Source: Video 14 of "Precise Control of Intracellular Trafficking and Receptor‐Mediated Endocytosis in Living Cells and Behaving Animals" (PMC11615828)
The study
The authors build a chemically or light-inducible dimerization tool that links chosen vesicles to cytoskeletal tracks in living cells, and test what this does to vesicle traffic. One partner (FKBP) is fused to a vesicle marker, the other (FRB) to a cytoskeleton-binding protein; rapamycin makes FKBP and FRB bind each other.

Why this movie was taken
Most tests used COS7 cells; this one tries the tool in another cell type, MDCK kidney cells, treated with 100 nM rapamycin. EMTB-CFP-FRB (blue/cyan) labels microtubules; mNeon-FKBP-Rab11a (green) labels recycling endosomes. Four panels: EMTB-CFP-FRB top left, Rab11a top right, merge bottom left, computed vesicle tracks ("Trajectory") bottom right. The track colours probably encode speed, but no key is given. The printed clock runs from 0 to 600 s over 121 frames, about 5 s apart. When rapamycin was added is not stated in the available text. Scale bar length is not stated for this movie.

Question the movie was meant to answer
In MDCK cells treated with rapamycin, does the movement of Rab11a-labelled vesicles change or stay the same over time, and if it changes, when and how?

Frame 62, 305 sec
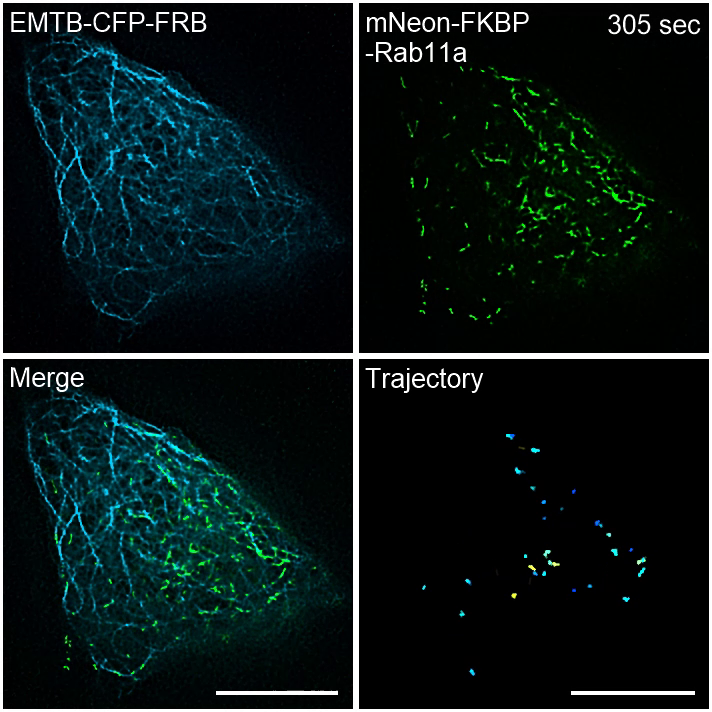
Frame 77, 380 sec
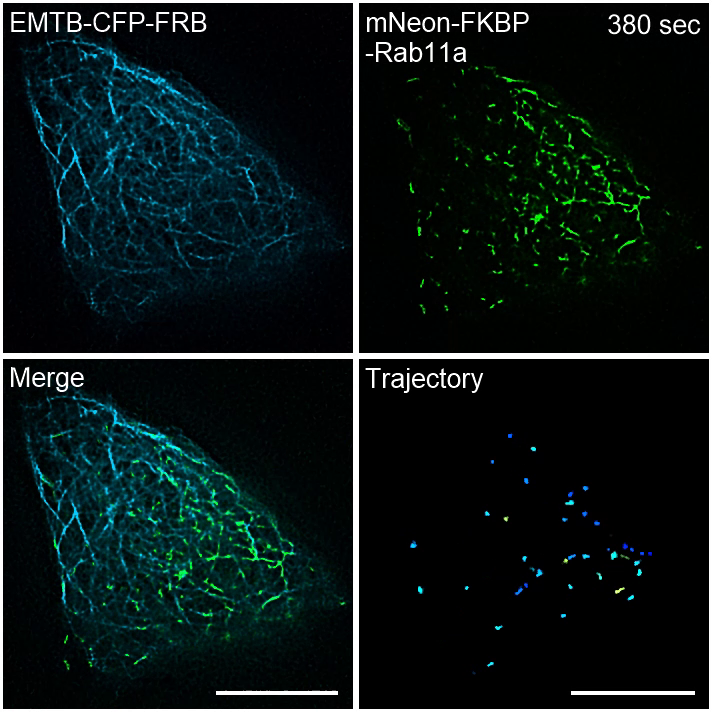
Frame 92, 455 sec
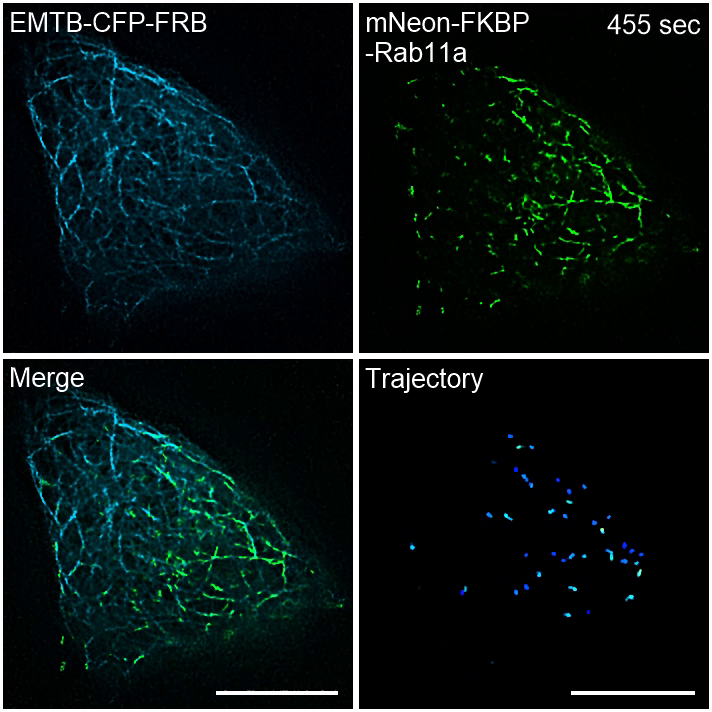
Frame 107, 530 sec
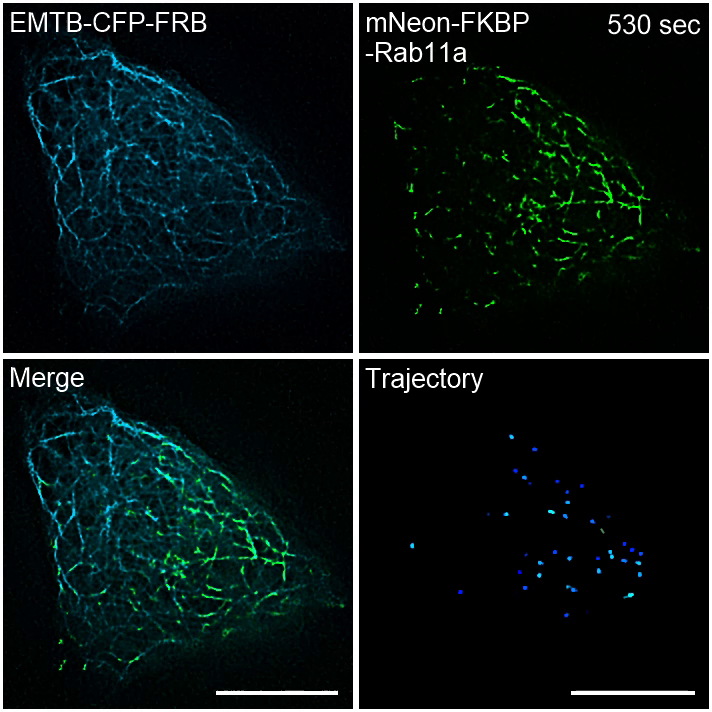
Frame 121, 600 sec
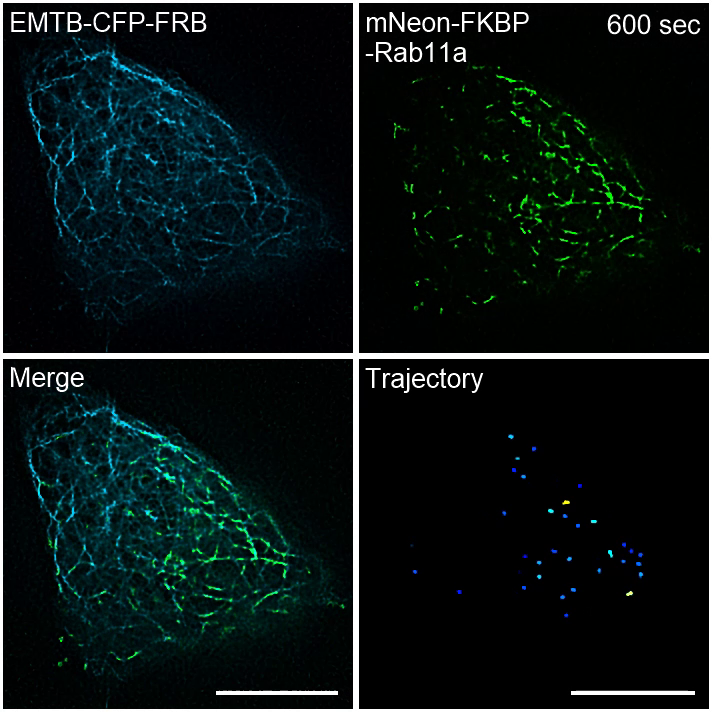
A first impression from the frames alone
EMTB strengthens where Rab11a membrane accumulates, although EMTB dims in the cell as a whole. Seen: the EMTB line under the straight limb becomes more distinct while the general EMTB signal falls. Inference: capture may work in both directions. FKBP-rich membrane could recruit or retain EMTB-FRB, draw nearby microtubules into a bundle, or stabilise the microtubule beneath it. CFP-to-mNeon FRET would tend to dim CFP there, so it would not explain the gain. Some of the rising Rab11a-EMTB overlap could then be EMTB moving onto endosomes instead of endosomes moving onto microtubules, which changes how the overlap should be read.

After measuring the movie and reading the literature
Microtubule tag builds up where vesicles are captured
In one kidney cell given a drug that links vesicles to a microtubule-binding tag, the tag's signal also grew at the captured vesicles, so the growing overlap of the two colours may not only mean that vesicles moved onto microtubules.

What could not be tested comes first: the movie has no tubulin label, so EMTB on membrane cannot be told apart from more microtubule beneath it. The main result is from one MDCK cell.

The tool ties FKBP on vesicles to FRB on EMTB, a microtubule-binding domain. The first reader saw EMTB strengthen where Rab11a membrane gathers. That is real. On the straight limb EMTB rises from 43 to 61 (frames 70-118) while the cell mean falls from 45 to 36. Across the cell, EMTB filament contrast on versus off Rab11a is 0.95-1.06 before rapamycin and 1.84 at the end (raw ratio 1.54); shifting the Rab11a image abolishes it. Along filaments the signals go from unrelated to correlated at 0.32-0.37. EMTB is high inside Rab11a segments and falls past their ends, and keeps rising after Rab11a nears plateau.

Bleed-through is at most a small part. FRET dims CFP in the paper's mNeon-FKBP cell. Bleaching and focus do not select covered filaments.

Support comes from one COS7 cell in Video S3. LAMP1 lysosomes start as holes in EMTB; 67 tracked lysosomes then gain EMTB while their surroundings dim, and the mean excess is round. Figure S3 shows FRET at lysosomes.

Several measurements cut the other way. Median lysosome EMTB still falls short of the brightest nearby microtubule, exceeding it in only 40%. In merged Video S4 panels, 2 of 5 cells (VAMP2, Rab5b) rise beyond control drift; 3 of 5, including Rab11a itself, do not. With late masks bare filaments rise too, and already bright covered ridges hold steady and do not gain. Signal near limbs falls slightly, as expected from zipping or from depletion.

I favour two-way capture at about 62%: vesicles are held on microtubules and EMTB-FRB is concentrated at FKBP-rich membrane. The local gain is seen; its seat and mechanism are inferred. Capture alone (18%) and bundling or stabilisation (17%) remain open.

The paper reports slowing of Rab11a in MDCK (Figure S13) and describes lysosome FRET as lysosomes moving to microtubules. Rapamycin bringing FRB proteins to FKBP membrane is established (PMC3641059). What is left is modest: in this cell, overlap with EMTB-CFP-FRB may overstate movement of vesicles onto microtubules, and an independent tubulin label would decide.

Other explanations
1. One-way capture onto existing microtubules, with network and membrane arriving together, about 18% as the whole cause; it surely contributes. For: pre-arrival EMTB contrast is only 0.09, so membrane and microtubule may move in together; microtubules do move. Against: predicts equal EMTB on and off Rab11a; observed 1.84-fold contrast, 1.54-fold raw, and a drop past segment ends.
2. Bundling or stabilisation of microtubules under membrane, about 17% as main cause. For: rings at 3-10 px lose 7-13% relative to cell mean while limbs gain 75%, which zipping OR depletion by recruitment would give. Against: LAMP1 gain is round. Not excluded.
3. mNeon bleed-through, under 3% as main cause. Frames 13-18: zero-lag slope 0.049, displaced 0.044; frames 4-10: 0.065 against 0.031 at +6 frames, so an upper bound near 0.034, about 4 units at Rab11a 125, against an on-minus-flank of 31. Late slope 0.41. LAMP1 is a CFP hole before rapamycin.
4. FRET-sensitised mNeon light in the CFP channel: in the mNeon-FKBP cell strong FRET comes with CFP falling from 57 to 39, so net effect there is dimming. Filter bands not given in what was read. Unlikely.
5. Bleaching, focus, display scaling: cannot by themselves give an on/off difference in one frame; deconvolution may exaggerate it.

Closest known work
Nearest opened precedent: PMC3641059 (passages): rapamycin translocates FRB-tagged baits to FKBP-tagged membrane anchors. Same chemistry and direction; differs in yeast, static anchors, no microtubule partner. Left as new: a microtubule-bound FRB partner gathering at the vesicles it is meant to capture, and what that does to overlap as a readout.
PMC11615828 (source, passages and figures opened): FRET at lysosomes is already shown; redistribution of EMTB is not measured in what I read.
PMC2845799 (abstract only): FKBP-tagged adaptor subunits rerouted to mitochondria in seconds; same principle.
PMC7090928 (opened): no match for rapalog, FKBP or FRB; not a precedent.
Seven searches found no direct report; coverage is open PMC titles and abstracts only.

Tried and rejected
- Late-defined limb versus bare masks: both rise; selection effect. Replaced by per-frame on/off ridges, along-filament correlation and segment ends.
- Forward-following matched pixels: raw 1.12x under Rab11a, 0.64-0.76x off (to frame 118), but bare microtubules move away, and already bright ridges do not gain; not used as main number.
- Per-lysosome axis test: centre/axis 0.50-0.64 to 0.92, still below 1; came out short of showing EMTB on membrane away from microtubules.
- Single ring-shaped lysosome: FRET ring clear, EMTB ring only suggestive.
- Video S4/S5 merges: labels, saturation and compression contaminate; 3 of 5 cells within control drift.
- Tau movie: only looked at.

